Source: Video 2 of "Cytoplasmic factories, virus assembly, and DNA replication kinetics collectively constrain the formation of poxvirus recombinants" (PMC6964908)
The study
Poxviruses replicate their DNA in cytoplasmic structures called factories, each of which begins from a single infecting particle. The authors use live-cell light microscopy and electron microscopy to follow factories in infected cells and ask what affects the mixing of viral DNA between them.

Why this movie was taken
It is the live part of a correlative light and electron microscopy experiment; the same cell was then fixed for transmission electron microscopy. BSC40 cells (monkey kidney line) expressing eGFP-cro, a DNA-binding green fluorescent protein that marks viral DNA in factories, were infected with vaccinia virus at MOI 5. Single panel, apparently inverted greyscale (dark = more eGFP-cro signal). The dark bodies fit the labelled factories; the large pale rounded area is not identified in the paper. Spinning disc confocal; the matching figure uses projected images. The printed clock is hours:minutes post-infection, 03:45 to 04:35; about 27 distinct frames, so roughly 2 min apart (inferred). No scale bar visible.

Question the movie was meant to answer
How do the factories behave over this period, in position, size, shape and relation to one another?

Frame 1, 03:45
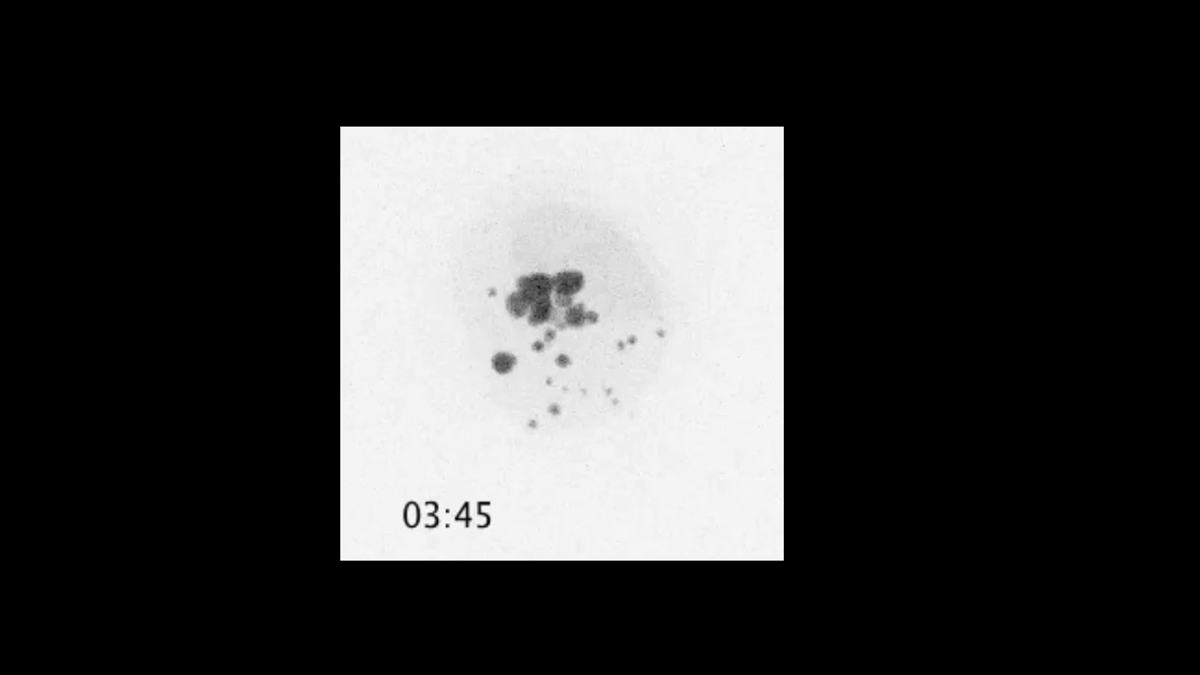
Vaccinia virus replicates its DNA entirely in the cytoplasm of this monkey kidney cell. Each infecting particle releases a core that enters the cell and uncoats, and its genome is copied by virus-encoded enzymes into a growing DNA mass, the factory. In other work, rapidly growing factories are largely enclosed by ER membrane, and factories migrate toward the nuclear periphery and begin to merge there (PMC4985154). eGFP-cro binds DNA, so its signal reports where viral DNA has accumulated. Recombination between genomes from different particles requires their DNA to meet, so the movie tests whether neighbouring factories grow, collide, stay separate or merge.

At 03:45 replication is well under way but uneven. Several large, DNA-rich factories are packed into a lobed cluster whose constituents can still be told apart by outline and eGFP-cro density, although overlap in depth could make separate factories appear joined in a projection. One large round factory lies alone, and more than a dozen smaller ones are scattered through the cytoplasm; these probably started later or replicate more slowly. The pale disc is probably the whole cell, filled with unbound eGFP-cro. Its faintly stronger part, which the cluster indents or overlaps, is probably the nucleus, since eGFP-cro also labels nuclei weakly in other infected cells of this study. One frame cannot show whether touching factories share DNA.

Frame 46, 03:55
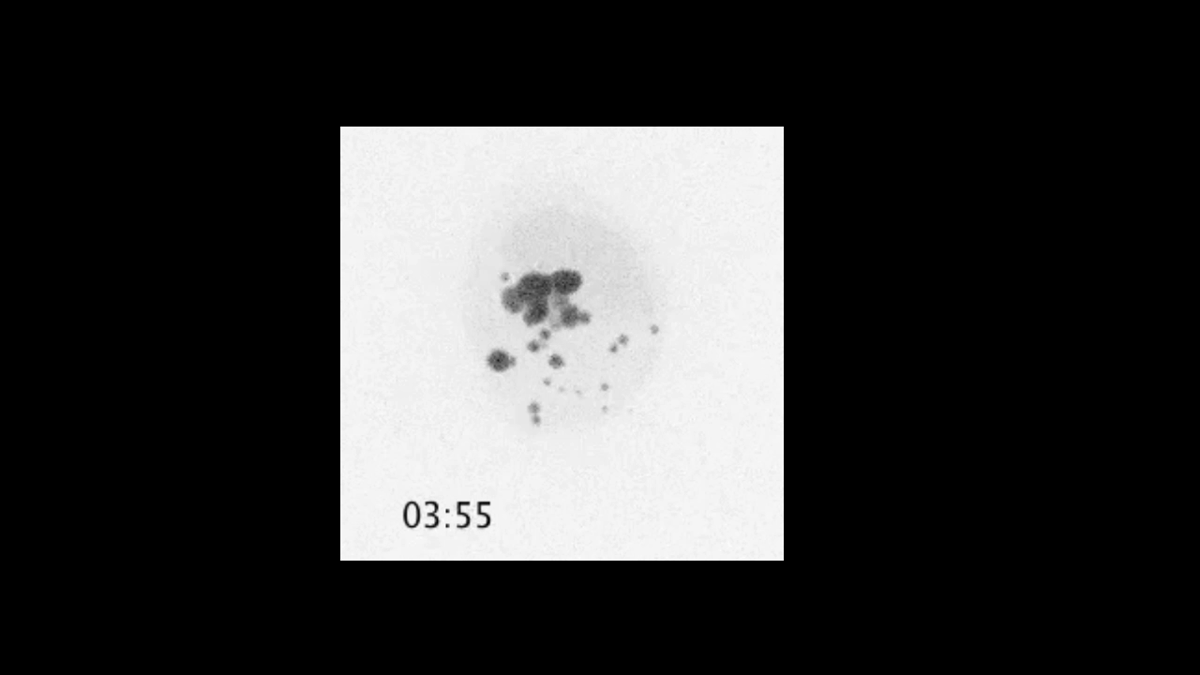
The small factories are moving and meeting neighbours, while the large ones mostly hold their places. Two small factories on the far side of the cell from the cluster halve the distance between their centres and now touch, and another closes in on the cluster's edge while shifting along it. The big cluster only drifts slightly, as do several other factories, so these approaches exceed the shared drift. Small factories are probably carried by microtubule motors or pushed by cytoplasmic flow, whereas large ones meet more drag and crowding.

The solitary large factory now has a small DNA body against its side. This could be a neighbour that has docked or one previously hidden above or below it; a slight bulge there at 03:45 favours the second.

Contact has not brought obvious mixing. The two densest factories, on the nuclear side of the cluster, press together until their junction is about half as wide again, but an eGFP-cro dip still marks it, and the paler flank lobe keeps its boundary and lower density. Something, possibly residual ER membrane or the DNA–protein matrix itself, may be holding their contents apart. Growth over this interval is too small to judge.

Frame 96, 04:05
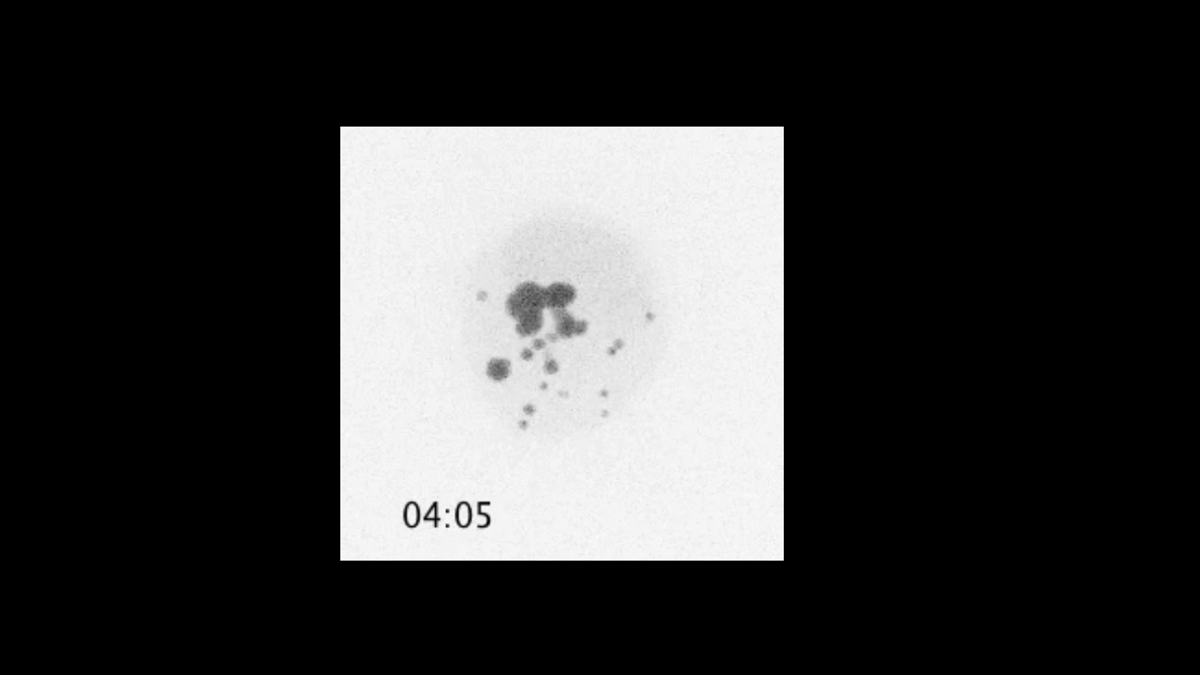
Some neighbouring factories appear to blend, but contact does not always lead to joining. In the cluster, the paler flank factory shifts against its denser neighbours until their boundary and density difference almost disappear, leaving a more continuous mass by 04:05. This could be coalescence, with the factories' boundaries giving way, but one lying over another would look the same in projection, and the cluster's footprint also shrinks, as overlap would predict. The small body beside the solitary factory is gone by 04:00, leaving a rounder outline, so it has either been absorbed or moved behind it.

Elsewhere, the far pair that touched has separated again, so that encounter was reversible, while another pair near the cell edge now touches yet stays distinct. The small factory at the cluster's edge has moved away into the cytoplasm and become fainter and broader, probably by changing depth, so its earlier approach was not capture. Such reversals suggest cytoskeletal jostling more than steady inward transport, with something probably still resisting fusion.

The nucleus-side cell margin also draws in slightly and a faint halo of cytoplasm beyond it fades, so the cell may be starting to retract there.

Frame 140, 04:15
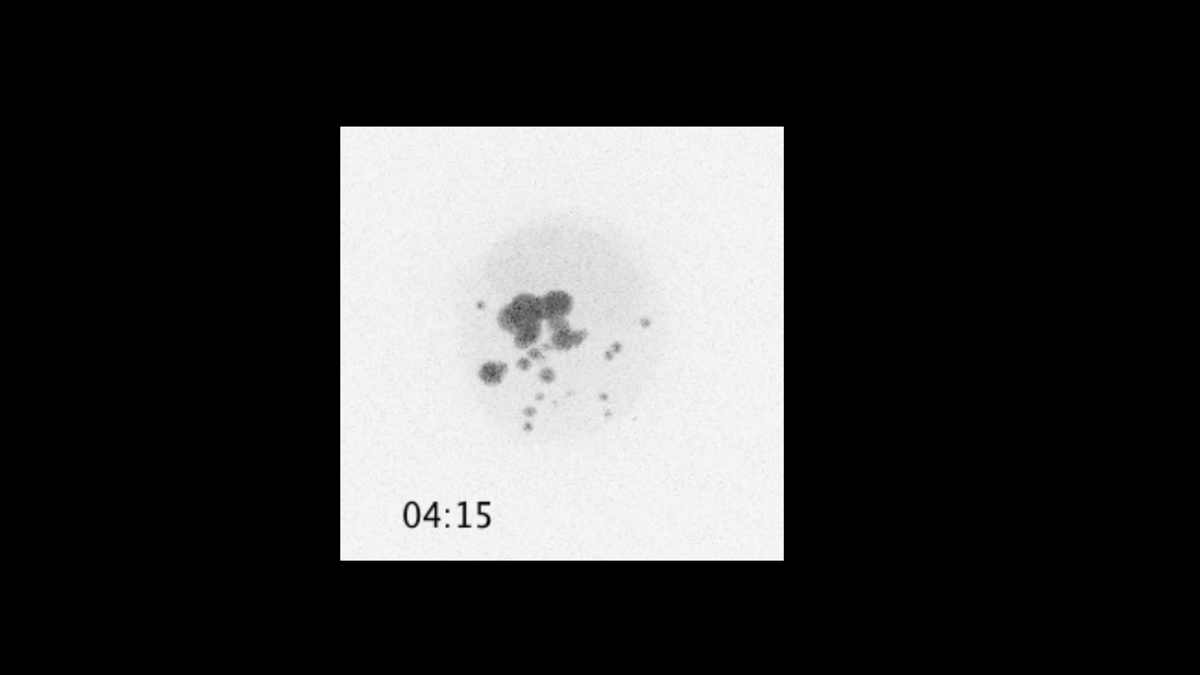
The factories are proving more separable than they looked, since two apparent mergers come undone. By 04:10 a paler lobe, with lower eGFP-cro density, stands out again on the cluster's outer flank, and it is still recognisable at 04:15. The solitary factory, smoothly round at 04:10, again carries a small body on its side at 04:15. The simplest reading is that factories slid over or behind one another and re-emerged, although a newly arrived neighbour or a deforming factory could also produce the side body.

The smallest lobe of the cluster swings around its larger partner and draws out into a tapered shape without detaching, so this contact is flexible and perhaps adhesive. The cell-edge pair has parted slightly. Meanwhile, the cluster and nearby small factories shift together toward the more distant ones, which hardly move, probably carried by shared cytoplasmic movement. Replicated DNA can therefore lie side by side for many minutes without visibly blending, which would limit recombination between factories.

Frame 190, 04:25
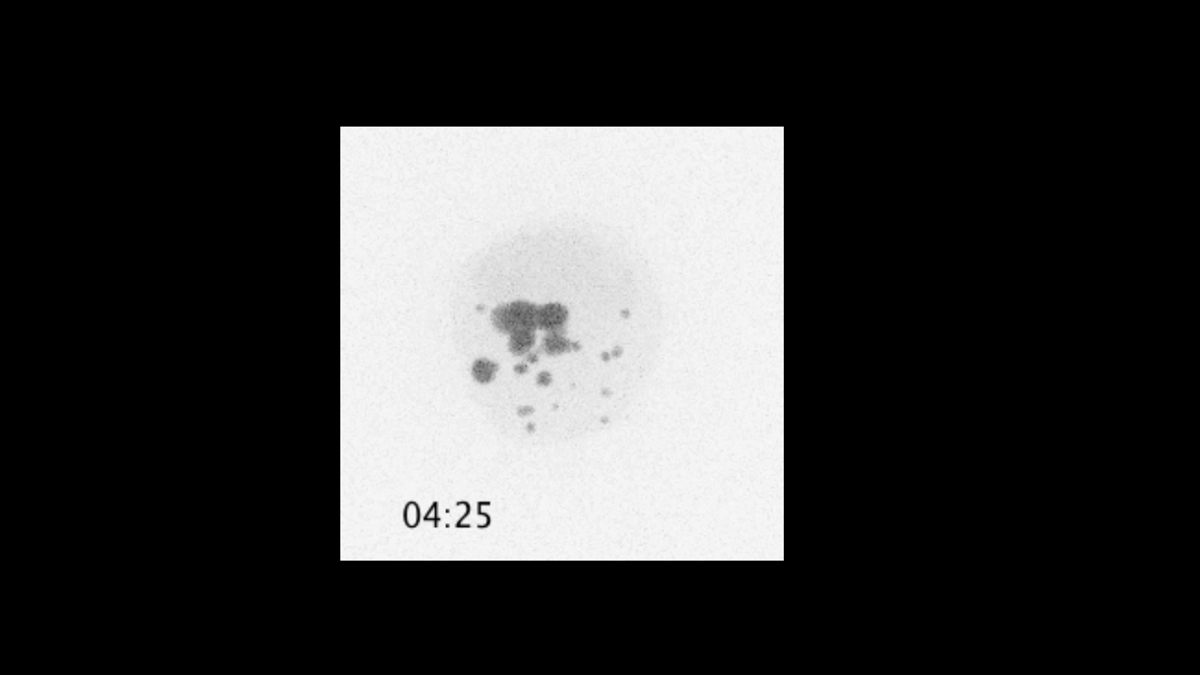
The factories keep rearranging while remaining separate, and one contact is weakening. The cluster's small tapered lobe shrinks in outline through 04:20 and by 04:25 is a bead joined to its larger partner by only a narrow neck. Its partner may be partly hiding it, but the neck suggests the two are being pulled apart, with adhesion or a strand of shared matrix still linking them. The larger partner meanwhile draws closer to the dense factory on its nuclear side, shortening the paler zone between them.

The cluster's outer flank becomes smoother, yet its eGFP-cro density stays lower there, so closer packing or overlap explains this better than mixing of DNA. The side body on the solitary factory recedes again to a slight bulge.

Among the small factories, one near the cell edge moves inward, two others widen their gap, the cell-edge pair pivots around itself, and another pair now appears docked as an elongated doublet. Such mixed directions fit cytoskeletal jostling.

The solitary factory now covers roughly a quarter more area than at the start, partly because of the side body, but its eGFP-cro signal is about a quarter weaker per area and its total nearly level. Its DNA may be spreading out; the nucleus dims too, so bleaching may hide new DNA.

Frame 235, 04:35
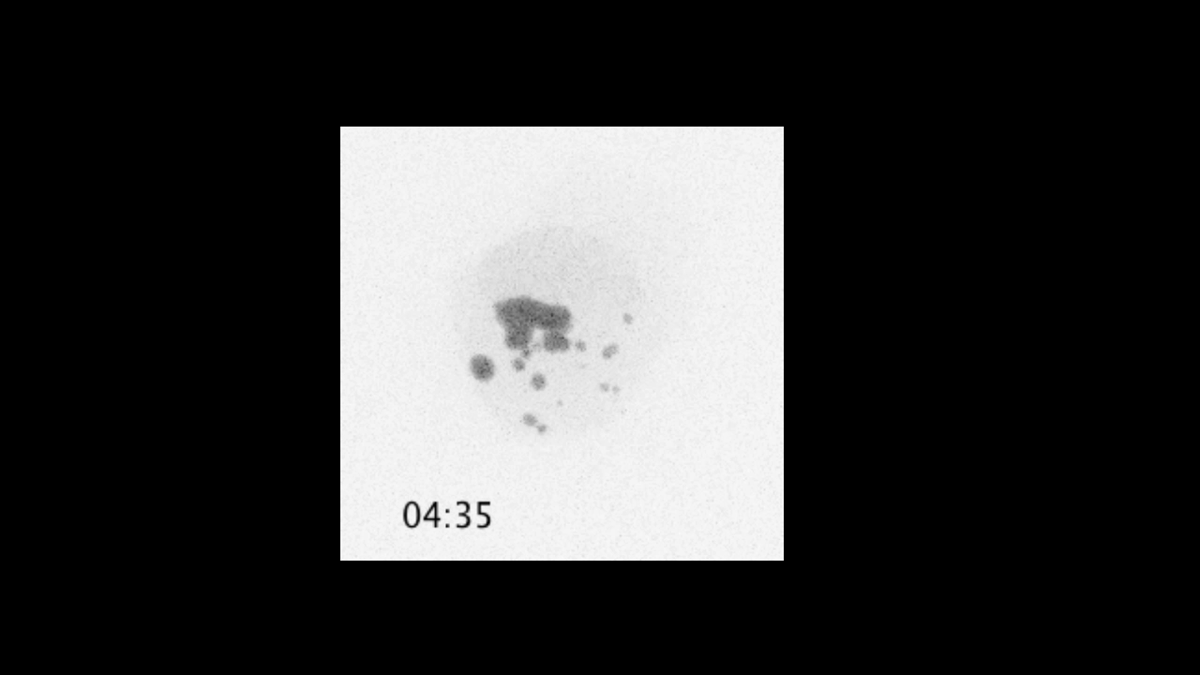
One long contact breaks while others tighten. The bead tethered to the cluster's larger cytoplasm-side lobe thins its neck by 04:30 and is clearly separate by 04:35, so minutes of adhesion did not commit these factories to merging. That lobe instead presses closer to the dense factory on its nuclear side, closing the paler zone between them. The faint small factory that had lingered just off the cluster's outer flank is missing at 04:30, when a bump appears on the flank, and neither can be told apart at 04:35; it may have docked, or left the focal depth.

The pale flank lobe, still distinct at 04:30, also blends into its neighbours by 04:35, as the two dense factories form a smoother bar. In another infected cell of this study, two touching factories took roughly fifty minutes to lose their waist, so blending within five minutes fits rotation or overlap better than fusion, though it does not exclude it.

The solitary factory loses its bulge and becomes a smooth oval. Small factories keep re-pairing: the cell-edge pair closes into a constricted doublet, the far pair stays close, and two others end near each other after being well apart. A faint bulge of cytoplasm appears beyond the nucleus at 04:35, possibly a bleb; vaccinia is known to cause cell contraction and blebbing (PMC5425256).

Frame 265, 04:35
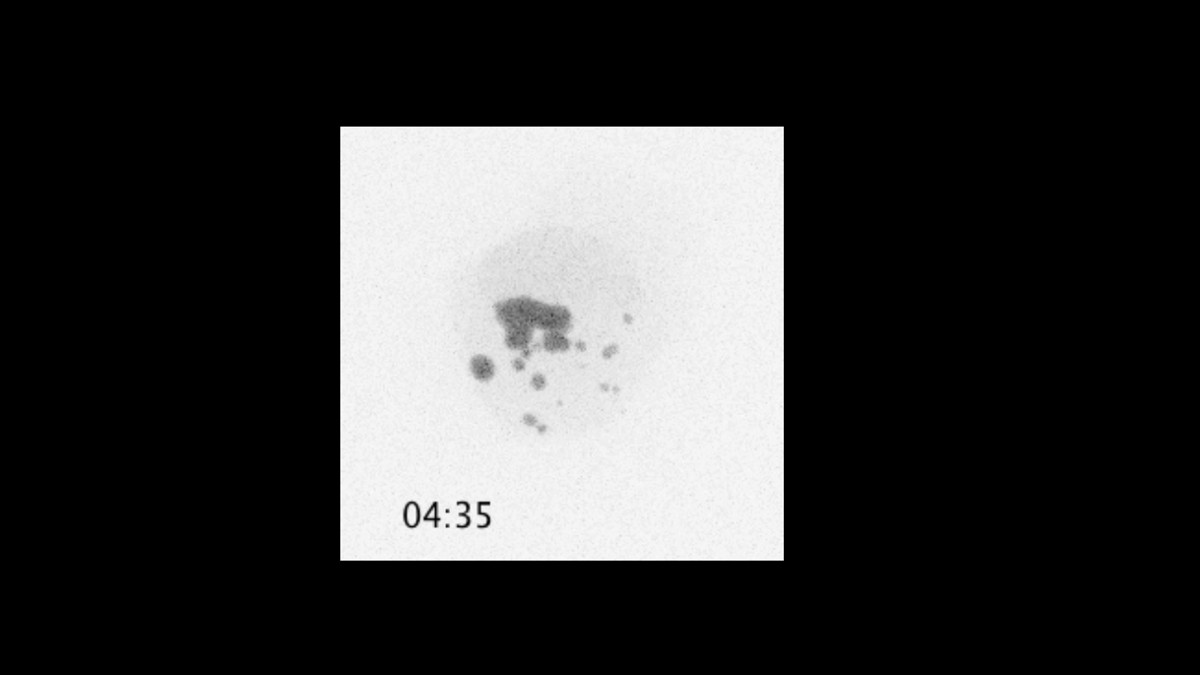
The factories show no further movement or change, because the movie is holding its last time point: the clock stays at 04:35 and every factory keeps its position, outline and eGFP-cro signal. This adds no evidence that the final contacts are stable, and the smooth bar in the cluster could still be either coalescence or overlap.

The held view does show the state reached after fifty minutes. Several large factories are packed against one another beside the probable nucleus, yet the two lobes on the cluster's cytoplasmic side still have recognisable outlines. The solitary large factory remains apart, and small ones persist as singles or touching pairs. Much of the viral DNA is therefore still in separate bodies despite repeated encounters, which probably limits recombination between them. Inside the bar this cannot be judged, and eGFP-cro cannot tell which genomes are in each factory.

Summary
Vaccinia builds each cytoplasmic factory around replicating viral DNA, which eGFP-cro reports here. In other work, ER membrane largely encloses growing factories, which migrate to the nuclear periphery and merge there (PMC4985154).

At 03:45 several large factories form a lobed cluster against a weakly labelled area, probably the nucleus, with one large factory apart and many small ones scattered. Small factories approach, separate and pair again, probably through cytoskeletal jostling. By 04:05 a paler cluster lobe seems to merge, yet it is recognisable again by 04:10. The solitary factory gains, loses and regains a side body, so apparent merging can be overlap in depth.

From 04:15 a small lobe tapers, thins to a neck and separates by 04:35, while a faint factory lingering near the cluster's flank is lost from view at about 04:30. The two dense nuclear-side factories end as a smooth bar, but the cytoplasm-side lobes keep recognisable outlines and the solitary factory stays apart. The last view holds 04:35.

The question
The movie answers partly. There are eleven time points five minutes apart, so faster moves are missed and the identity of the smallest factories between views is uncertain. Position: small factories wander in mixed directions, while the cluster and nucleus shift together toward the far side of the cell. Size: the solitary factory covers about a fifth more area by 04:30 to 04:35 than in the first ten minutes, and an isolated medium one about a quarter more, but their eGFP-cro signal per area falls by about a quarter and their totals do not rise. They spread modestly, without proof of added DNA. Shape: separate lobes (03:45), a tapered lobe (04:15), then a smoother, compact bar (04:35). Relation: contacts are frequent and often reversible. The two dense factories press together early and the dip between them is almost gone by 04:35, the best candidate for lasting fusion, but projection cannot separate coalescence from overlap and eGFP-cro does not distinguish genomes.

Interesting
The cell may be contracting. The nucleus-side margin moves inward by about a tenth of the cell's length while the opposite margin moves only slightly, and a faint bulge appears beyond the nucleus at 04:35. Vaccinia's F11 protein drives contraction and blebbing through RhoC and ROCK, not RhoA (PMC5425256), and this could push factories together. Overall cell length falls by only about 7%, and drift or focus change could contribute. Confidence is low to moderate. Test with a membrane marker and inhibition of ROCK or myosin II, or depletion of RhoC.

Factories spread as they dim. DNA may be loosening within them, new DNA may outrun a limited supply of eGFP-cro, or bleaching may hide growth, since the nucleus also dims by about a fifth. In another infected cell of this study, a lone factory roughly doubles in area over 108 minutes while its total signal stays nearly level. Confidence is moderate for spreading, low for cause. Test with EdU pulses and three-dimensional volumes.

Unequal eGFP-cro densities in the cluster become more even by 04:35. This could mean DNA mixing, probe redistribution, bleaching or overlap. Confidence in mixing is low, since an earlier apparent merger reversed and a pair in another cell needed roughly fifty minutes to lose its waist. Electron microscopy of this cell could show whether membrane or cytoplasm still separates the touching factories; labelling the genomes of different parents separately in three dimensions would test mixing. Photobleaching one lobe would measure probe exchange, but not DNA mixing by itself.

